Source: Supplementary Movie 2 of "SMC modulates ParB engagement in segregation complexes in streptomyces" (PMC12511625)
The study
The authors label the chromosome segregation protein ParB with HaloTag in Streptomyces venezuelae, a filamentous, spore-forming bacterium, and follow it in living cells with or without the condensin SMC.

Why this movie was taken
It is the wild-type control (strain KP006: parAB deleted and replaced by parAB-HaloTag under its native promoter, SMC present), to compare with a matching film of a strain lacking smc. Cells grow in a microfluidic chamber at 30 °C. Red: ParB-HaloTag with a fluorescent ligand (Janelia Fluor 549 in the caption; the methods name TMR). Green: NADA, a fluorescent D-amino acid that labels peptidoglycan and is used to show septa. Grey: phase contrast. Single overlay panel. The printed clock runs from -60 to 225 min over 20 frames, about 15 min apart; in the related figure, time 0 is when the authors judged that the hypha stopped growing. Scale bar: 1 µm in that figure, not stated for the movie.

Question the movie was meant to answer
How do the ParB and NADA signals in a sporogenic hypha change over time, in amount and arrangement, when SMC is present?

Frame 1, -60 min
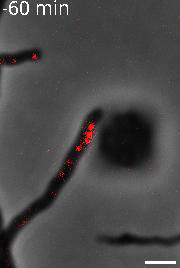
The subject is a growing *Streptomyces* hypha, a multinucleoid tube that extends at its tip and holds many uncondensed chromosome copies in shared cytoplasm. From other work, ParB binds parS sites near each chromosome's origin and spreads over neighbouring DNA, so each ParB-HaloTag focus marks one or more origins. ParA and the polar scaffold keep the leading origin close behind the tip. During sporulation, extension stops, ParB forms regularly spaced complexes, SMC is loaded at or near them and compacts the DNA, and FtsZ ladders direct septa between the chromosomes. With SMC present, this film sets the normal timing and spacing of that sequence against which the smc mutant will be judged.

An hour before the authors' growth arrest, the hypha is still undivided and its origins are not yet evenly arrayed. ParB is concentrated in a few bright, partly merged clusters just behind a ParB-free apex, with fainter, irregular foci back along the stem; the neighbouring hypha has a focus nearer its tip. The merged clusters probably hold several origins too close to resolve, perhaps because chromosomes are replicating there. No NADA cross-bands are visible, so septation has not detectably begun.

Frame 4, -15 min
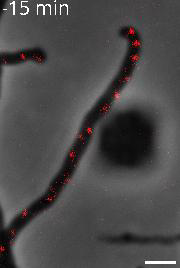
The hypha is still extending fast at its tip, and its origins are spreading into a chain of separate ParB complexes. The old bend near its base stays in place while the hypha lengthens by seven to eight hyphal widths, fastest in the last 15 min, when the apex begins to curl; new wall is therefore being added at the tip.

The leading ParB cluster travels with the apex at a roughly constant distance, which supports the ParA-dependent tethering of one origin near the tip known from *S. coelicolor* (PMC5157956). Behind it, the merged clusters resolve into discrete foci, and by -15 min roughly a dozen, dimmer and more alike, line the hypha, closest together near the tip. Replication followed by ParA-driven separation probably explains this, though ParB may also be assembling on origins too faint to see earlier. ParB looks redistributed rather than clearly more abundant.

Spacing remains uneven, and no NADA cross-bands are visible, so the origins are spreading before any detectable septation. The neighbouring hypha barely lengthens, so this rapid growth is not shared by both hyphae.

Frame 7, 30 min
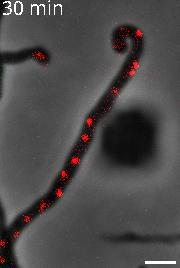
The hypha stops elongating, and its ParB now gathers into stronger, more compact complexes. The tip adds about two more hyphal widths of wall as it curls into a hook by 0 min, then barely advances over the next half hour, which fits the authors' time zero.

ParB signal along the stem roughly doubles between -15 and 30 min, while the number of foci there hardly rises, from about ten to twelve. The complexes are therefore mainly growing, probably as more ParB is made and spreads around each parS-rich origin; *parAB* promoters are strongly induced in sporulating hyphae (PMC4852455). At 15 min the chain is already fairly even. By 30 min a mid-stem complex has dimmed almost to background, leaving a wide gap, and the pair below the hook has drawn closer, while a close pair in the lower stem has moved apart. The array is thus formed but not yet settled.

The ParB focus near the apex at 0 min gives way to diffuse signal in the hook. The tip complex may be disassembling once extension ends, although the curled tip could be partly out of focus. No NADA cross-bands are visible, so ParB assembly precedes detectable septal wall.

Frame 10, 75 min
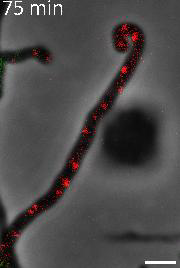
The hypha has stopped extending and still holds its full ParB array at 45–60 min, but the array begins to fail by 75 min. The hook only curls slightly tighter. At 45 min a complex again occupies the mid-stem gap, close to where one stood at 15 min, and the crowded pair below the hook has separated. Its origin therefore probably never left; ParB on it had dimmed, or it had moved out of focus. This is the most even spacing so far, and ParB signal in the stem is at its highest.

The evenness does not last. By 75 min ParB signal has fallen by about a fifth, complexes in the lower stem have drawn closer in pairs, and the one in the neck below the hook has given way to diffuse signal, leaving a new gap. ParB may be exchanging between DNA-bound and free pools, though bleaching or focus could also dim foci. A focus reappears near the curled apex at 45 min and then fades, so the earlier loss there was probably not permanent disassembly.

Faint NADA signal appears in the older hyphae at the base, but no cross-bands form in this one. Septal wall is therefore not detectable 75 min after arrest. Division may still have begun: in *S. venezuelae*, FtsZ rings become visible around growth arrest (PMC4852455), and FtsZ is unlabelled here.

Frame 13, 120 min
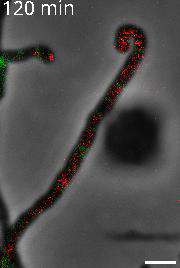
The hypha is dismantling its ParB array, and the first faint NADA signal appears along its stem. Its length and hook hardly change. By 90 min only a few compact complexes remain, and by 120 min most have become diffuse patches, with one broad cluster persisting in the lower stem. The dimming at 75 min now looks like the start of this sustained loss rather than a brief fluctuation.

Total ParB signal in the stem is down by about two fifths from its 45–60 min peak, and the signal between complexes does not rise as the complexes fade. ParB is probably unloading from DNA, perhaps as its CTP-dependent clamps open without being replaced, but the overall fall suggests that some is also degraded, diluted below the display floor or bleached. The origins need not have moved; they may simply no longer be marked. The neighbouring hypha's tip complex fluctuates but at 105–120 min is about as bright as in many earlier frames, so uniform bleaching alone is an unlikely cause.

At 120 min, weak NADA patches appear at mid-stem, where the signal is strongest, in the lower stem and below the neck, beside or between ParB patches. They may be the earliest septal peptidoglycan synthesis, but they do not yet form a regular ladder.

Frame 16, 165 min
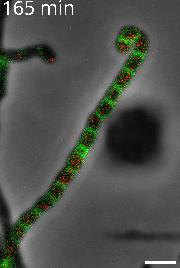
The hypha now builds its sporulation septa, dividing the tube into a row of prespore-sized compartments. By 135 min faint NADA bands already stand at about eleven evenly spaced sites along the stem, with signal also in the hook. They then strengthen in place, and by 165 min form a ladder of roughly a dozen, unequal in brightness and about one and a half hyphal widths apart, reaching almost to the base. The mid-stem site seen at 120 min is the strongest throughout, so the early patches were probably the first septa, with the others following within about 15 min. Such near-synchronous septation fits the FtsZ ladders known from other work, which recruit peptidoglycan synthesis at many sites together; FtsZ is not imaged here.

ParB remains as weak, diffuse patches mostly between the bands, so its compact complexes had largely dispersed before most septa became visible. The stem has about as many compartments as it earlier had ParB foci, consistent with about one chromosome per compartment, though DNA is unlabelled. The outline is barely constricted, and septum closure cannot be judged.

The neighbour, still without cross-bands, loses most of its tip ParB signal between 135 and 165 min, so ParB can disperse in a hypha with no visible septa.

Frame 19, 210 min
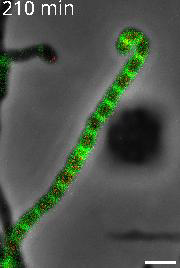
The hypha now reinforces the septa it has already placed. The NADA ladder keeps essentially the same positions from 165 to 210 min, while total label in the stem more than doubles and the bands become more continuous across the tube, most clearly below the hook. Peptidoglycan synthesis is therefore probably continuing at established division sites rather than opening many new ones. The bands nearest the base remain less distinct.

NADA also increases between the bands, proportionally more than at the bands, and is slightly stronger at the edges of the compartments than in their centres. This could be early spore-wall synthesis along the side walls, which in *S. coelicolor* is directed by a complex of Mre proteins resembling the elongation machinery of rod-shaped bacteria (PMC4416010), although label build-up or blur from the septa could contribute. The neighbouring hypha stays dim and unbanded, which argues against a general rise in NADA signal.

ParB hardly changes over this interval, staying as sparse, diffuse signal mostly between the bands, and no regular array of foci returns. Septal growth thus continues without visible ParB complexes. The outline is still barely constricted, so the prespores have not visibly rounded or separated.

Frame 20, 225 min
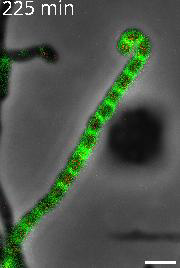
The hypha adds no obvious new septa in this last interval and continues strengthening the compartments it has. The NADA ladder keeps its positions, and in the hook the label now outlines the curled compartments a little more clearly. Side-wall NADA also persists and is slightly stronger in places, consistent with ongoing wall synthesis around the prespores, although label build-up would look similar. Toward the base the bands stay blurred, so septation there may be less advanced or simply out of focus.

ParB remains only as sparse signal inside the compartments, with no return of compact foci. Over the whole film, ParB goes from tip-biased clusters to a chain of bright complexes around arrest, then largely disperses before the NADA ladder appears and strengthens. This is the wild-type order to compare with the *smc* mutant; SMC's own contribution cannot be read from this film alone. The outline is still barely constricted, so the film ends before visible spore rounding or separation.

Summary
A sporogenic *Streptomyces* hypha turns a growing, multinucleoid tube into a chain of prespores by arraying its chromosome origins and then building septa between them. At -60 min, ParB is concentrated in merged clusters behind the extending tip. By -15 min these give way to a chain of separate foci, probably through replication and ParA-driven separation. Extension stops around 0 min, and by 30 min about a dozen stronger, compact ParB complexes line the stem. From other work, ParB complexes are needed to load SMC, which folds and helps compact each chromosome (PMC8410768).

The array is most even at 45 min, begins to dim by 75 min and is mostly diffuse by 120 min, when the first weak NADA patches appear. By 135 min faint NADA bands stand at nearly all their final sites, and by 165 min they form a clear ladder. The hypha then strengthens these septa, and probably its side walls, until 225 min, without visible prespore rounding or separation. DNA, SMC, ParA and FtsZ are not imaged.

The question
With SMC present, ParB changes from tip-biased clusters (-60 min) to a chain of bright, roughly regular complexes (15–45 min), then disperses (75–120 min) and stays weak and diffuse between septa. Its signal in the stem rises about 2.4-fold from -15 to 45 min, then falls to somewhat under three fifths of that peak by 120 min and less than half by 225 min. NADA follows later: no bands through 105 min, weak patches at 120 min, faint bands at about eleven regular sites at 135 min, a clear ladder at 165 min and steadily stronger bands with fixed spacing to 225 min.

The movie answers clearly for order and arrangement, but only partly for amount: these intensities come from a contrast-scaled overlay, bleaching, focus and label build-up are uncontrolled, and only one hypha completes the sequence. NADA also dates septal wall rather than the start of division: in *S. venezuelae*, FtsZ rings appear around growth arrest (PMC4852455), so the ParB array and an unseen FtsZ ladder probably overlap. SMC's contribution needs the mutant film.

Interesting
First, ParB complexes foreshadow the compartments. At 15 min exactly one clear focus lies in each of the eleven stem intervals later bounded by NADA bands, and at 45 min all but one does. The gap at 30 min was only a passing dimming of one complex. Origins may therefore mark where septa are excluded, although the match weakens from 75 min as complexes shift and fade. I am moderately confident, from one hypha. Tracking a labelled origin locus with FtsZ and NADA would test it.

Second, the mid-stem site labelled most strongly by NADA at 120 min remains the brightest in the stem through 225 min, yet the other stem sites follow within about 15 min. Septal wall synthesis may start at favoured sites and then spread quickly, rather than being fully synchronous. Confidence is low from one hypha; frequent FtsZ imaging across many hyphae would show whether a site leads.

Third, the neighbouring hypha barely extends and forms no ladder in the same chamber, although its ParB also fades, mostly after 135 min. Commitment to sporulate may be decided hypha by hypha, or this one may simply be delayed. Confidence is low; longer filming with a sporulation-gene reporter, such as *whiG*- or *whiI*-dependent expression, would distinguish these.

